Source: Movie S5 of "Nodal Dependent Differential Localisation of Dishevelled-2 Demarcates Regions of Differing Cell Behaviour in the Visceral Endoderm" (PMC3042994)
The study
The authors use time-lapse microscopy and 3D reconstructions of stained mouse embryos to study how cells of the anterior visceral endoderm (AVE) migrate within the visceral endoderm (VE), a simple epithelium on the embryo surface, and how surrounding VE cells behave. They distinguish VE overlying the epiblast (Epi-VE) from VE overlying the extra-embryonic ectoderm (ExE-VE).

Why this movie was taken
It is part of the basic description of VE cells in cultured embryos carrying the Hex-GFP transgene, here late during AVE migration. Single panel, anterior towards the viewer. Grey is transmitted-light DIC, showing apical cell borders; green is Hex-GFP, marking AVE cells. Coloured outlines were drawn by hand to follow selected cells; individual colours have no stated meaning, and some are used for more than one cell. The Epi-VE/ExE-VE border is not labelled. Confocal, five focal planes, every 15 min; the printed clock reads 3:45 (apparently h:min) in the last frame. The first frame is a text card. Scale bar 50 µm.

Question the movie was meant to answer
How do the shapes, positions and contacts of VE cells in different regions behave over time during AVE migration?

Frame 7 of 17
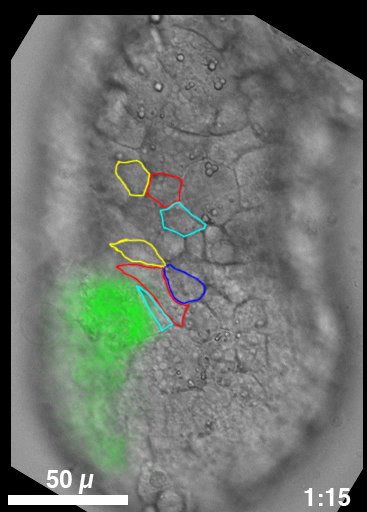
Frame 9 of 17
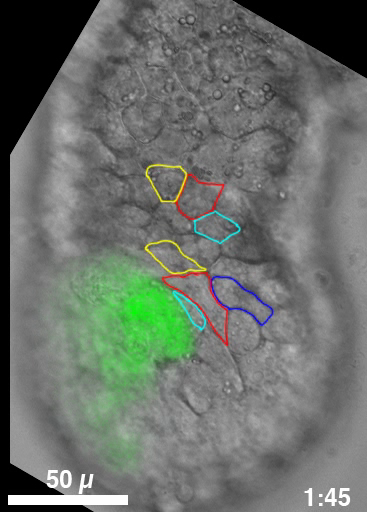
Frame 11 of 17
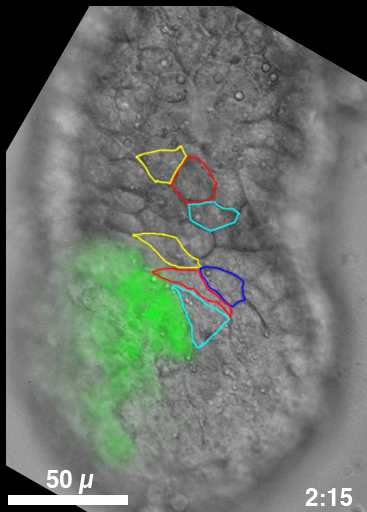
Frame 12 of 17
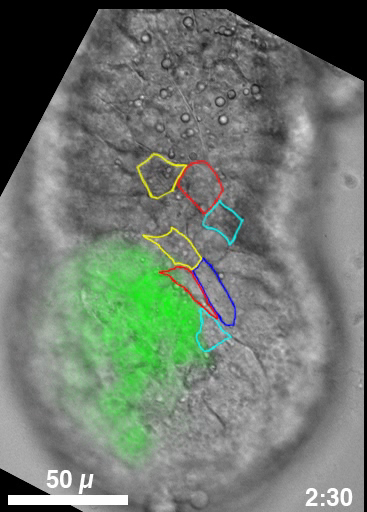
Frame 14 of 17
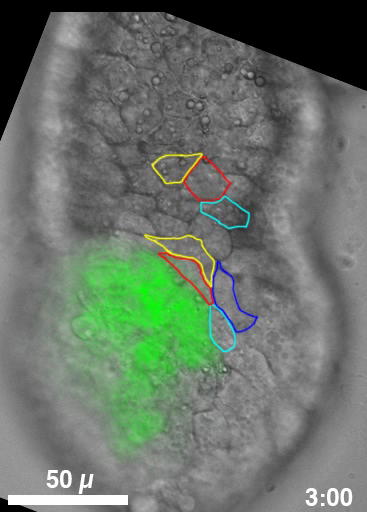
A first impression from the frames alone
The key exchange coincides with an abrupt area transfer that could be a change in cell identity. Seen: at 2:00 the strip-like cell is broad and the flank cell is a sliver. At 2:15 the strip-like cell is thin and the flank cell is a broad triangle over much of the area the strip-like cell had held. By 2:30 the flank cell is small again and distal. Inference: this may be real reciprocal apical relaxation and constriction just before the exchange. It could also be a manual tracing switch, for instance if the 2:00 sliver slipped under or beside the AVE edge and part of the former strip-like cell was relabelled, or if a cell divided. The neighbour-exchange conclusion for this quartet depends on identity being kept across these two 15-minute gaps.

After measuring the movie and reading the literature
Cell labels may slip during one neighbour exchange
In a film of the skin-like layer around an early mouse embryo, one traced cell seems to more than double in size in 15 minutes and then shrink, and in the next interval the hand-drawn labels may have slipped to different cells, though the single-plane film cannot prove it.

As the anterior visceral endoderm (AVE) pushes past its neighbours, the film follows four outlined cells at its flank and presents them as exchanging neighbours. The first reader saw one, a sliver beside the AVE, balloon and shrink around the exchange, and asked whether the labels stayed on the same cells.

Identity cannot be proved here: there are no nuclei, one plane is shown of five, and 2:15-2:30 registers poorly. Some image windows give shifts at which the labels are continuous or tied, and a matching test that allows rotation does not single out this interval.

The jump is in the outlines. The sliver measures 86, 225 and 117 µm² at 2:00, 2:15 and 2:30; the strip beside it 219, 135 and 109. The growth is the largest of 60 Epi-VE steps; 0 of 45 ExE-VE steps exceed 0.9 log2 units. It is not a simple hand-over: the summed area rises then falls, and the triangle covers only 17-28% of the old strip. A plain swap of these two labels is unlikely, since the old sliver falls inside the triangle in 6 of 6 shifts. Where their border truly lay cannot be read from the DIC.

The more doubtful step is the next one and includes a third cell, blue. Matching by translation barely favours the drawn labels in this 1 of 15 intervals. Under the shift given by borders outside the quartet, old red lies mostly in new blue and old blue almost wholly outside it. In 14 of 14 other intervals the red/blue border stays nearest its successor. Four other outlines, fitted independently, say the same (54% and 4%), although that fit fails in one earlier interval. A bright spot leaves blue and blue turns from compact to strip-shaped in 6 of 6 later frames. I infer, at about 0.55, that labels slipped by one cell, so the 'new' blue-cyan contact may be the old red-cyan contact renamed. The cause is untested.

Movie S3 has comparable area jumps in 3 of 56 Epi-VE and 0 of 56 ExE-VE steps, and label continuity fails in 1 of 14 Epi-VE intervals; 1 of 14 ExE-VE control intervals is also near zero.

The passages read mention neither the jump nor a tracing error, and Figure 2D omits 2:00 and 2:15. The general conclusion rests on four embryos, and AVE exchange was independently imaged at finer sampling. The doubt concerns this quartet only; blind retracing of the original stack would settle it.

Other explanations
A. Wholesale red/cyan swap at 2:00-2:15: about 0.05. Against: 84-98% of the old sliver lies inside the triangle and 0% in red in 6 of 6 shifts. For: the keep-labels margin there is among the smallest (0.11, or 0.08 with rotation), but still positive.
B. Same cells at 2:00-2:15, border drawn in different places or planes, so growth is largely tracing: about 0.55; compatible with the best explanation. For: rise and fall in 30 min, sum not conserved. Untested: neither predicted border position shows a ridge above background (about 2, against 4-10 for 4 of 4 visible control borders).
C. Genuine fast shape change with true exchange, labels right throughout: about 0.3. For: the shifts at which labels are continuous, rotation-allowed matching, and known lability of Epi-VE cells. Movie S3 has similar jumps, but by the same tracing method. Against: points 2-5 above.
D. Division of the strip: below 0.05; no new border or rounding seen, nuclei not available.
E. GFP, drift or a duplicated frame alone: below 0.05; cyan GFP excess declines gradually with no step at 2:15, and the frames differ.

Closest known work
Nearest opened: PMC3042994 (source): same embryo and outlines, general lability and exchange; what is left is the measured area jump and the doubt about label continuity, neither seen in the passages read.
PMC3274502 (opened in passages): same DIC, five planes, 15 min; Epi-VE rearrangement and rosettes; no check of this quartet seen.
PMC2914637 (opened in passages): AVE neighbour exchange imaged 6 times per hour, so the phenomenon does not rest on this quartet.
PMC11511681 (opened in passages): AVE projections; no apical-area pulses found.
Not opened, abstracts only: PMC6553843 (Epi-VE divisions during AVE migration); PMC5134023 (tracking epithelia across neighbour exchange); PMC11842944 (inter- and intra-user variability of manual tracing), a known kind of problem.

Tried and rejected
Red/cyan swap at 2:00-2:15: rejected by overlap. GFP as an identity marker for cyan: no step. Red/cyan border in DIC: undecided. Bright-spot constellation vote: uninformative even in control intervals. DIC-intensity registration of quartet-free windows at 2:15-2:30: ambiguous, script then crashed; replaced by ridge registration. Ridge under blue's mapped upper border: local peak, 98.9th percentile of shifts but not the maximum. Label test: fails in 1 of 14 S3 ExE-VE controls and, with rotation, is no longer lowest at 2:15-2:30. DIC registration for the S3 11-12 break: 2 of 3 windows put old orange in new magenta (69%, 56%), the third is a tie between two shifts, so this S3 break is only a lead. First segmentation missed overlapped outlines; replaced by a check.

